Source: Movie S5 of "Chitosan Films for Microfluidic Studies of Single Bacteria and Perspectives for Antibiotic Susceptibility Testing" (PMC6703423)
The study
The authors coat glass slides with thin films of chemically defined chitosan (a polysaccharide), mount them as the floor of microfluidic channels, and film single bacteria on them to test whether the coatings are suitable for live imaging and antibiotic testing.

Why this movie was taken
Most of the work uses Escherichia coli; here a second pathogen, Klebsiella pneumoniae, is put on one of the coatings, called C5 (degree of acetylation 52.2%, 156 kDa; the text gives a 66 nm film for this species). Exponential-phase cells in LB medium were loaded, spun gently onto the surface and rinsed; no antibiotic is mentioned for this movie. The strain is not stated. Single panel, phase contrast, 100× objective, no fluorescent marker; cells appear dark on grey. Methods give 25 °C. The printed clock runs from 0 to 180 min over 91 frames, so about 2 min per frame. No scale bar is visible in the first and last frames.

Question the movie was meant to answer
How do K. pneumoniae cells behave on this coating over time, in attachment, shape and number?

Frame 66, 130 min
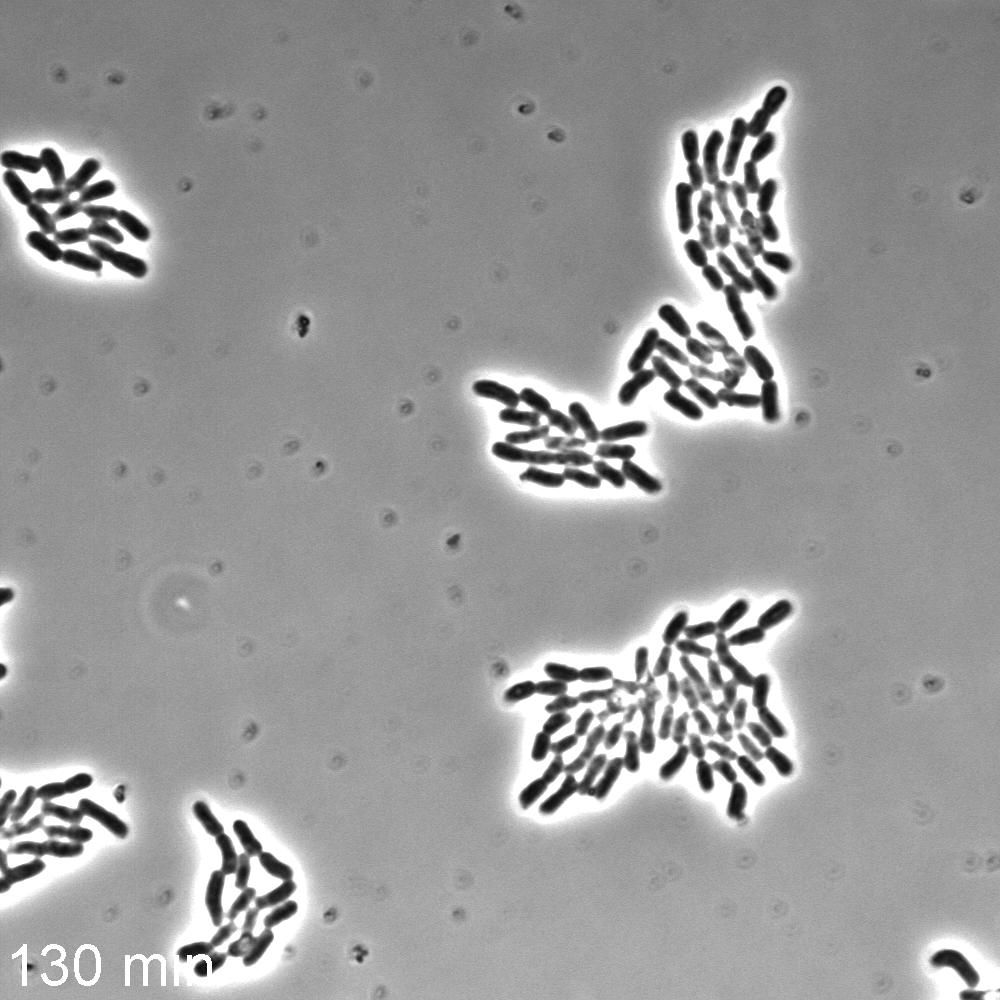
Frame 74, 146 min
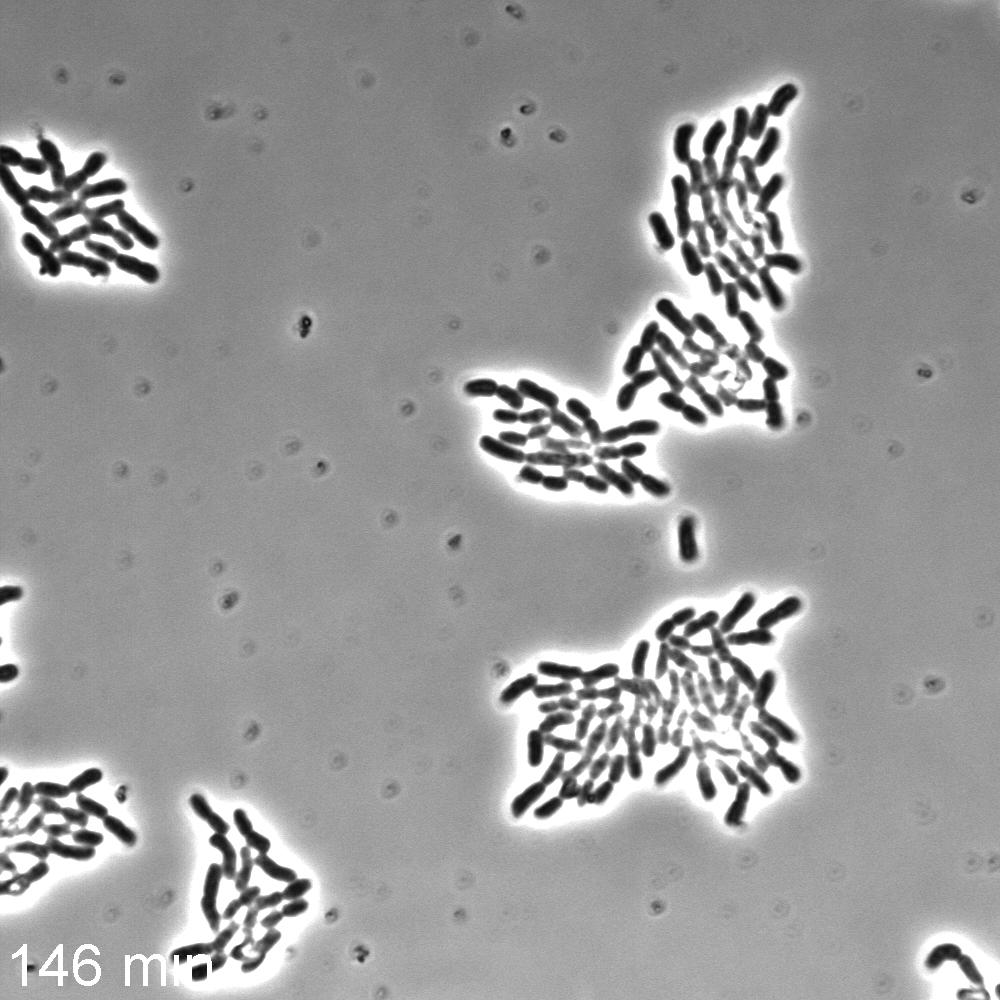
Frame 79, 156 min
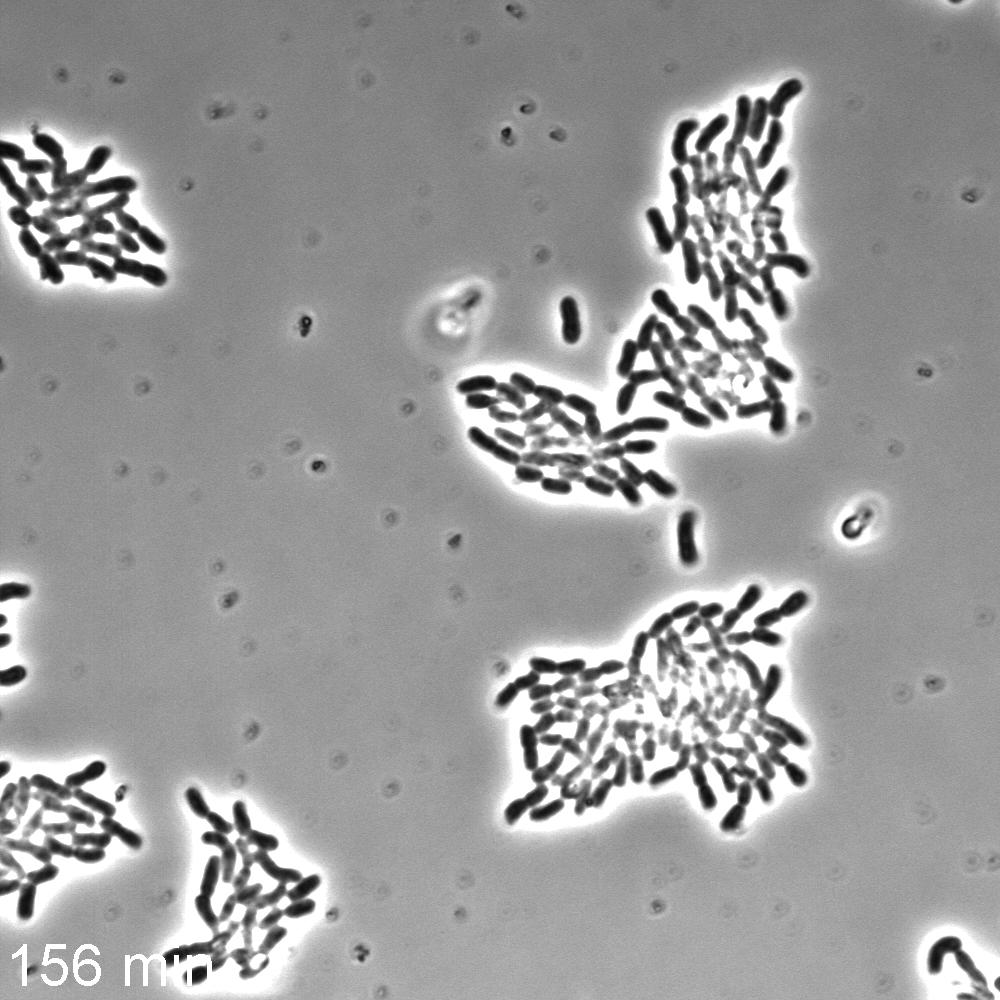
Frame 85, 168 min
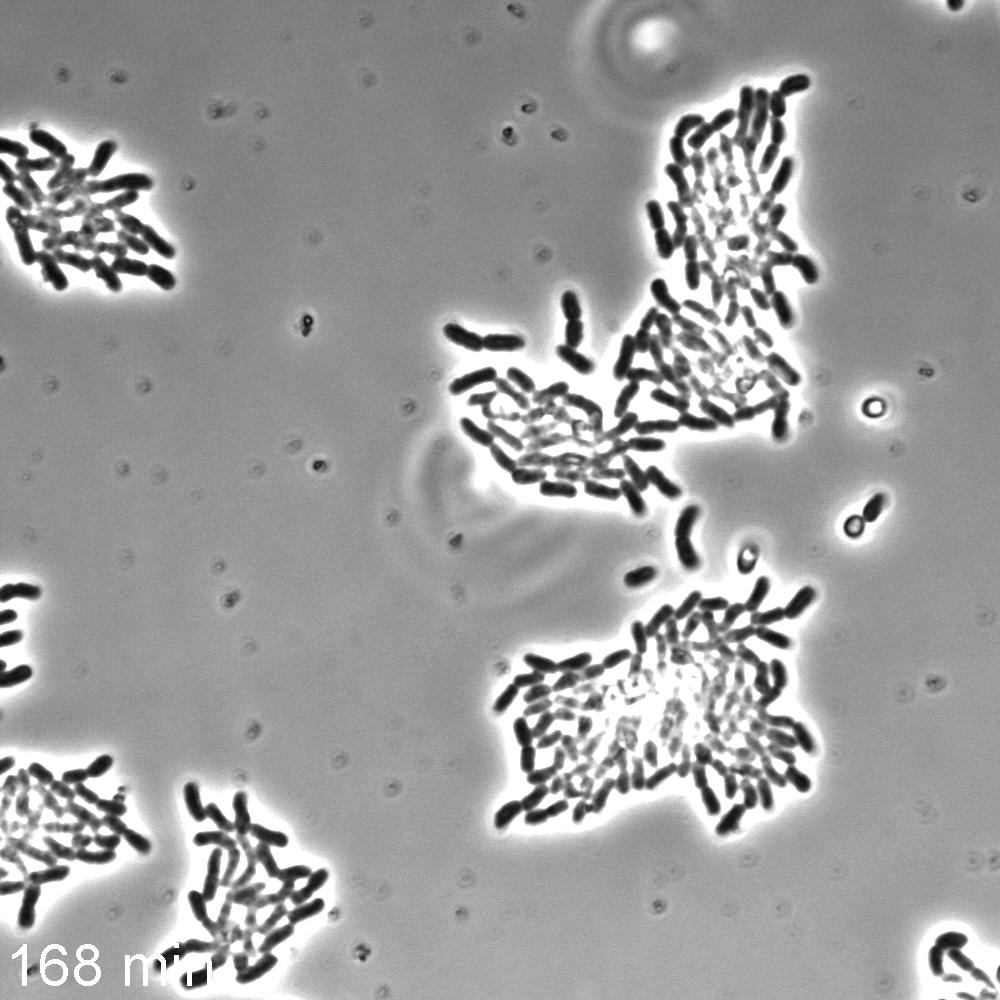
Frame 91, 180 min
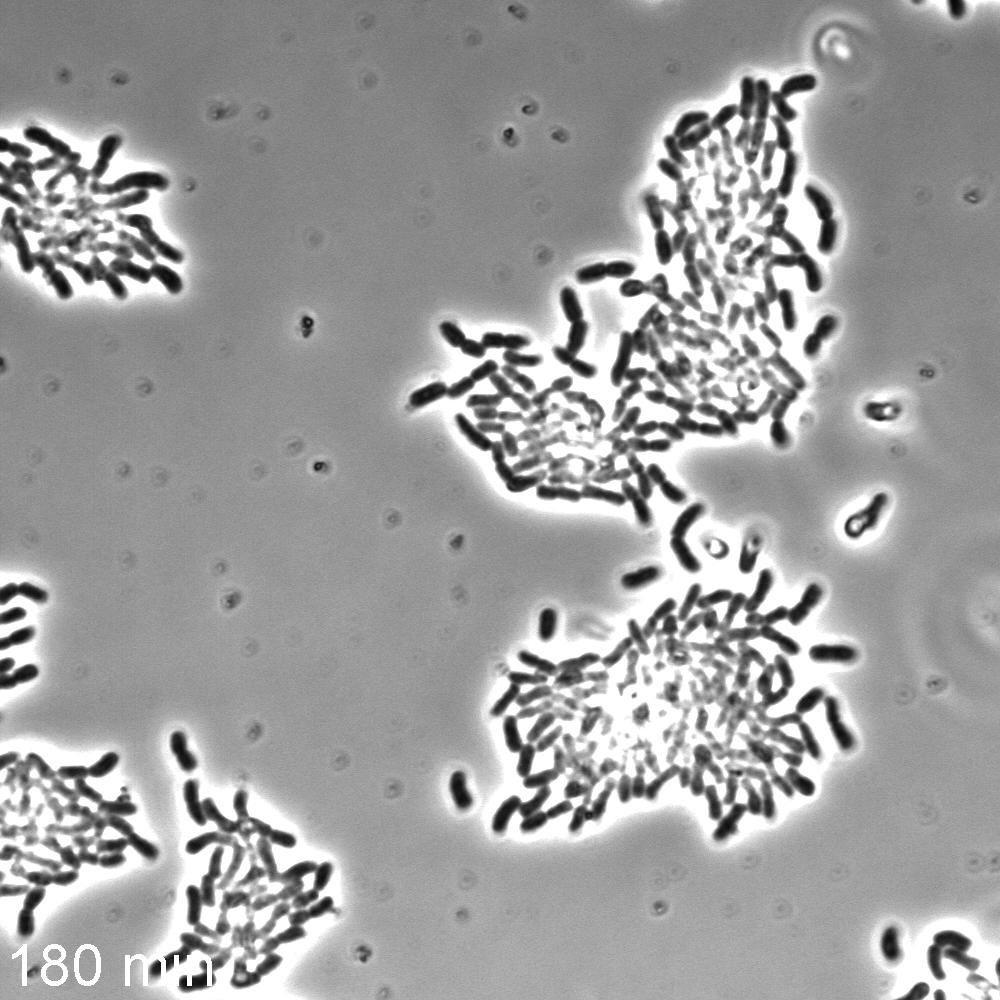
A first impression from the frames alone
Late arrivals settle near crowded colonies and leave a large bare area empty. Seen: after 136 min rods and pairs settle beside or between the right-hand colonies, with a few at other colony rims. No focused rod appears in the large bare area left of centre by 180 min. Inference: uniform rain from a mixed liquid should have reached that area too, so the clustering favours local shedding from crowded or upper layers and resettling within a few cell lengths. The notes left shed daughters and outside cells equally open, and this spatial pattern leans toward shedding. No cell is seen leaving.

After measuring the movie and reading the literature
Late-arriving cells settle beside crowded colonies
In one movie, 20 of 21 Klebsiella cells or pairs that landed after 136 minutes settled within about two cell lengths of an existing colony, where only about half of the free film lies, and none landed in the large empty area; where they came from was not seen.

The source of the late cells was not seen: none of the 21 landings could be traced out of a colony, and without labelled strains this movie cannot settle it. What it does show is where they land.

Between 136 and 180 min I mapped 21 landings of rods or pairs. In frames 4 to 68 the same detector found no whole cell arriving on open film, though one landed at 2-4 min. With colony outlines fixed before the first late landing, the median distance to a colony is 41 px against 96 px for free film. Fourteen of 21 lie within about one rod length, where 21% of the free film lies, and 20 of 21 within two, where 47% lies. The result holds within the right side alone. The bare box received none where 4.8 are expected, although the box was chosen after the emptiness was noticed. Specks settled uniformly on the same film (221, KS 0.90), but only 7 of them in the late window. The first 7 landings alone cluster only weakly.

The best explanation is that nearby colonies release cells which soon settle again. For about 6 of 21 landings a blurred cell lies at a rim one frame earlier, but this was not scored blind, and a cell sinking from the liquid would look similar. Release from upper layers is less secure: the bright share inside colonies rises only slightly in the right-hand group and shows no jump at onset. The main surviving rival is preferential capture of floating cells near colonies, including cells shed elsewhere in the channel; the late start does not exclude it. Twenty of 21 landings are at x>400 although the left colonies hold about 30% of colony area, so flow, stated as 3 ml/h, chance or unequal release also matters.

Movie S6 shows similar landings of E. coli by eye, but my test there failed. The other four movies are uninformative.

The paper shows E. coli growing away from the surface but, in the passages and figures opened, no resettling; its Klebsiella counts stop near 120 min. The kind of event is known: E. coli at ultralow flow reattaches 5-10 µm from its origin, and second layers favour detachment and downstream reattachment. What remains is one field with another species and coating, and a practical caution: a late new cell is not always a division in place.

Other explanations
1. Uniform rain of floating cells as sole cause: about 0.04. For: one landing at 2-4 min; a cell appears on C11 by 30 min in Fig. S3. Against: clustering and empty box. The 130-min silence does not exclude it, since floating cells could rise late as colonies elsewhere shed.
2. Floating cells, including cells shed elsewhere in the channel, caught preferentially near colonies (conditioned film, slow flow, rim capture): about 0.18. Fits all 21 positions; cannot be excluded without labels. Partly against: some land clear of any rim (up to 95 px), and about 6 of 21 have a blurred cell at a rim beforehand.
3. Flow alone placing cells on the right: about 0.05. Methods state 3 ml/h; whether it ran here is not shown. For: 20 of 21 at x>400, while colonies at x<400 hold about 30% of colony area. Against: clustering persists within x>400 (KS 1.6e-6). The side imbalance also speaks against every colony shedding equally: the upper-left colony received none.
4. Rim growth or division mistaken for landing: about 0.03 for most; possible for a few contacts, not for isolated rods (frames 73, 77, 78, 85).
5. Detection artefact: rejected; single cells stand out best on bare film.

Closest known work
Nearest: PMC11263347 (passages opened), E. coli in microfluidic flow. At ultralow shear most detached cells reattached immediately, 5-10 µm away; after about 280 min second layers upstream favoured detachment and downstream reattachment, and those data were set aside. Same: detachment with short-range reattachment, and late arrivals linked to second layers. It also supports rival 2 (cells from upstream). What is left as new: K. pneumoniae, a chitosan film, and landing positions tested against free film with specks as control, in one field; there the detachment was tracked, here it is inferred.
PMC5856753 (passages opened): growing neighbours detach cells, which can reattach; adhesion sets second-layer onset, under agarose. No satellite landings in the passages read.
PMC7070081 (passages opened): random initial settling of S. mutans.
PMC6760147 (abstract only): biofilm-dispersed K. pneumoniae colonise surfaces better than planktonic cells. PMC3856045 (abstract only): Pseudomonas biofilms release single cells.

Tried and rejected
Came out against or flat: the bright-interior test of layering. Weak: first 7 landings alone (KS 0.037); late-window speck control (n=7).
Not usable: two detectors of floating blurred objects. A check was swamped by specks and focus changes; in a check the early list (n=42, mean rank 0.65, 20 in the box) repeats one speck near (310,325) and the late list (n=61, mean rank 0.31) includes landed cells, so whether floating cells themselves cluster is untested. A check returned no output. The speck control of a check (late mean rank 0.13, 2 in the box against 21.5 expected) used a mask that leaves colony interior and edge as free film; it was replaced by a check. Movie S6 mapping mixed in initial colonies, a bad frame 22 and dense-colony fragments. Physical units not used: no scale bar in this movie.

